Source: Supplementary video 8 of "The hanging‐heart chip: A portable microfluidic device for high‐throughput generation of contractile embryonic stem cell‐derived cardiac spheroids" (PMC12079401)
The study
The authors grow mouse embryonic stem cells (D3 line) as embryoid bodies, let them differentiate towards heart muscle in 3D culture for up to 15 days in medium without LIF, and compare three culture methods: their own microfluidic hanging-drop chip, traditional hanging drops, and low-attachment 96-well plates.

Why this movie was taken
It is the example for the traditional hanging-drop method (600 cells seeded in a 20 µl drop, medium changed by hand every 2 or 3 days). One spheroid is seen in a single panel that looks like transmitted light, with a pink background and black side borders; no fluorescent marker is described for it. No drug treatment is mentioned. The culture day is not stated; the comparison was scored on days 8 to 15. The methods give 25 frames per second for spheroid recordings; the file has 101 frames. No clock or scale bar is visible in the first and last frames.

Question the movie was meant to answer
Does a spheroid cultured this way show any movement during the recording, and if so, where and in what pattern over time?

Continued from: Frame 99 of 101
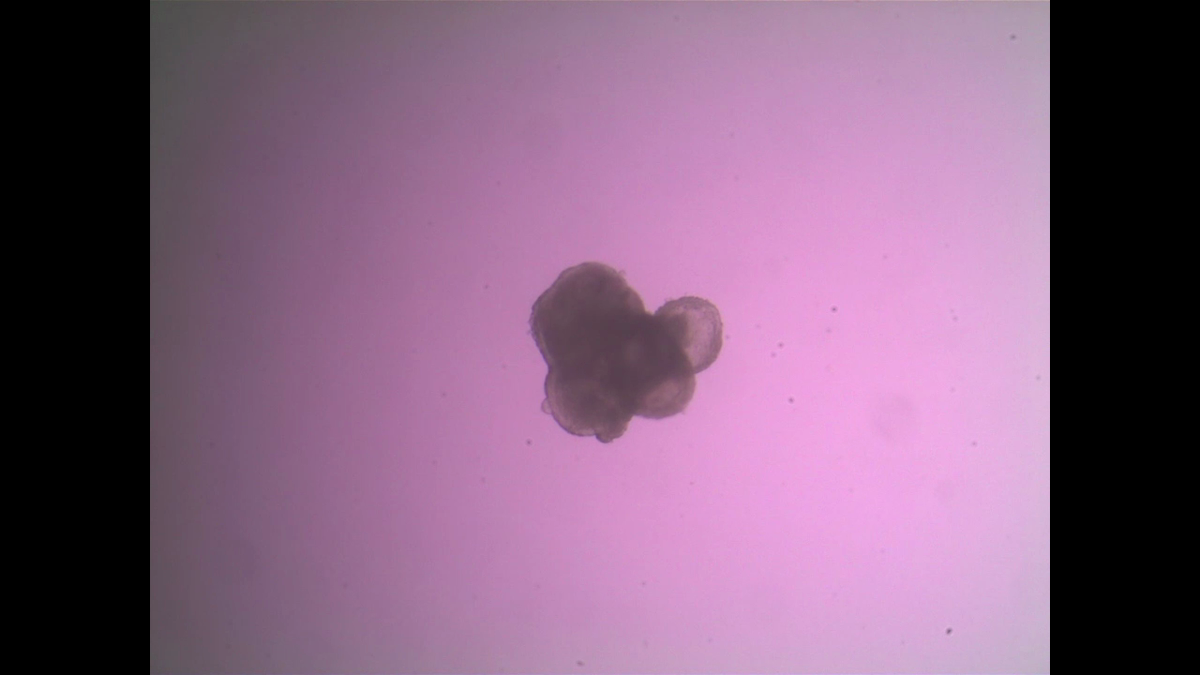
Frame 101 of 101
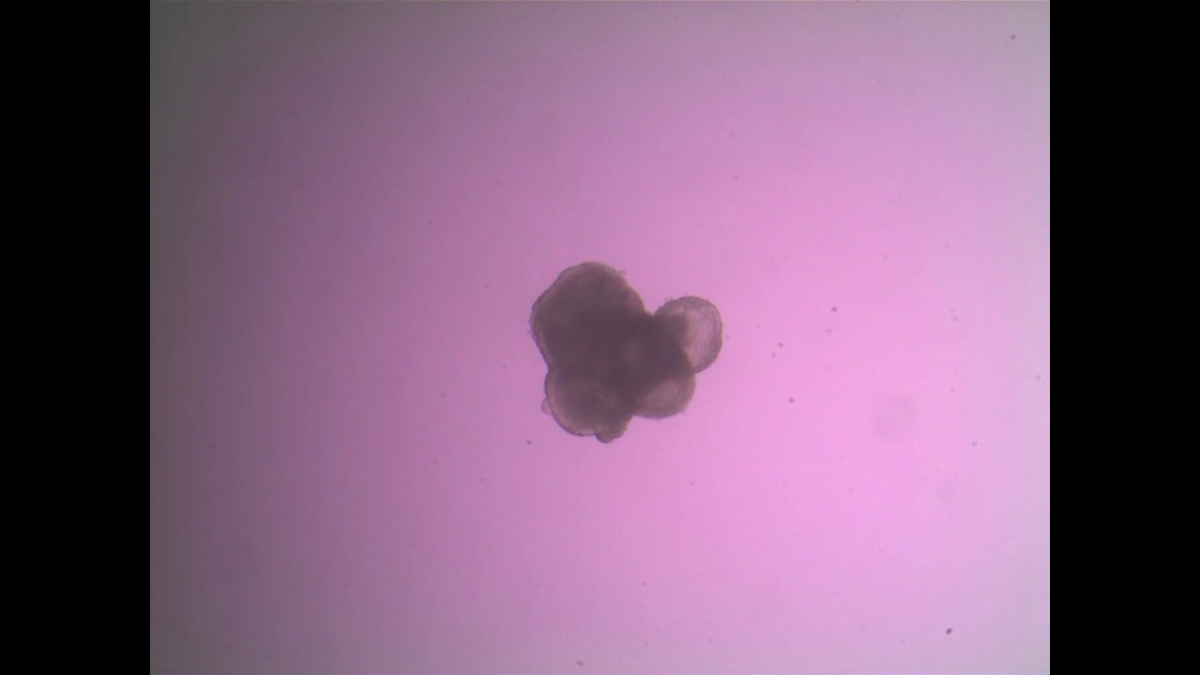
The embryoid body ends the recording in mid-relaxation. Over these last 80 ms or so the cleft eases outward slightly, and the waist has regained about half of what the second contraction took from it.

In about 4 s the body has therefore completed one slow cycle of contraction and relaxation and most of another, with peaks about 2.5 s apart. The pull is centred on the waist, most visibly the cleft between the large opaque lobe and the lower lobe, and the lobes around it follow. Slow, weakly coupled or few cardiomyocytes are the likeliest cause; a slower contraction by other cells, or some residual sway of the drop, cannot be excluded. A longer recording with a calcium reporter and sarcomere staining would separate these.

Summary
Mouse embryonic stem cells in a hanging drop adhere into an embryoid body, and without LIF can differentiate into several lineages. In other embryoid bodies, some mesoderm becomes cardiomyocytes, whose pacemaker currents and calcium cycling drive sarcomere shortening; gap junctions let a patch contract together and pull on its neighbours.

This body already has several lobes around a dense core at the start, including a clear, thin-walled lobe that is probably a fluid-filled cyst. It holds still for about 0.2 s, then contracts weakly and slowly across its waist. The cleft between the large opaque lobe and the budded lower lobe draws inward, the paler lobe comes in from the opposite flank, and the ends of the large and lower lobes bulge outward. The waist narrows by about 1.1%, is tightest about 0.9 s into the recording, and reopens by about 2.3 s. After a short pause, a second and stronger contraction narrows it by about 1.6%, peaks near 3.4 s, and is about half released when the movie ends. The growth that formed the lobes happened before the recording.

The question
Yes, the spheroid moves, but slightly. The movement is strongest at the cleft on the waist, opposite the join between the paler and clear lobes, and the other lobes follow. Over time it forms two contraction and relaxation cycles with peaks about 2.5 s apart, roughly 24 per minute if the stated 25 frames per second holds. Two peaks cannot establish how regular the rhythm is.

The two cycles move the same parts in the same directions, one direction shortens while the other lengthens, and the body as a whole hardly shifts. That favours contracting tissue over drift or sway of the drop. Most of the dark specks near the body are dirt on the optics, so their stillness says nothing about the medium; one faint speck that does drift moves steadily, without the body's rhythm.

The movement is much slower than a clear twitch in another spheroid of this study, recorded on the chip, which shortens within a frame or two and relaxes over roughly 0.4 s. Cardiomyocytes are therefore likely but not shown: no marker or drug response is present. Faster flips of the clear lobe between alternate frames are too entangled with video compression to read as beats, so small fast twitches are not excluded. One spheroid of unstated age cannot show how often, or how well, hanging-drop bodies beat.

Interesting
First, the contraction takes most of a second to build and longer to release. Few or weakly coupled cardiomyocytes, slow immature calcium handling, or cooling on the microscope could each explain this; the earliest beats in the mouse embryo's heart are also slow, about 30 per minute (PMC5059139). I am fairly confident of the deformation and less so of its cause. Calcium imaging at a controlled temperature, with a myosin inhibitor such as blebbistatin, would test it.

Second, the pull centres on a cleft where lobes meet. A band of muscle may lie there or deep in the core, or the cleft may simply be the softest part of the outline. Sections stained for cardiac troponin T and connexin 43, matched to a displacement map, would distinguish these. The lobes themselves could come from fused aggregates or uneven growth, which daily imaging with differently labelled cells would separate.

Third, the clear lobe may be a cyst whose epithelium, perhaps endoderm-like, pumps fluid inward. Its upper wall dips as the waist tightens, so it is probably dragged and not beating by itself. I am moderately confident of a cavity but not of its cell type. Optical sections stained for SOX17, GATA4 and laminin would check this.

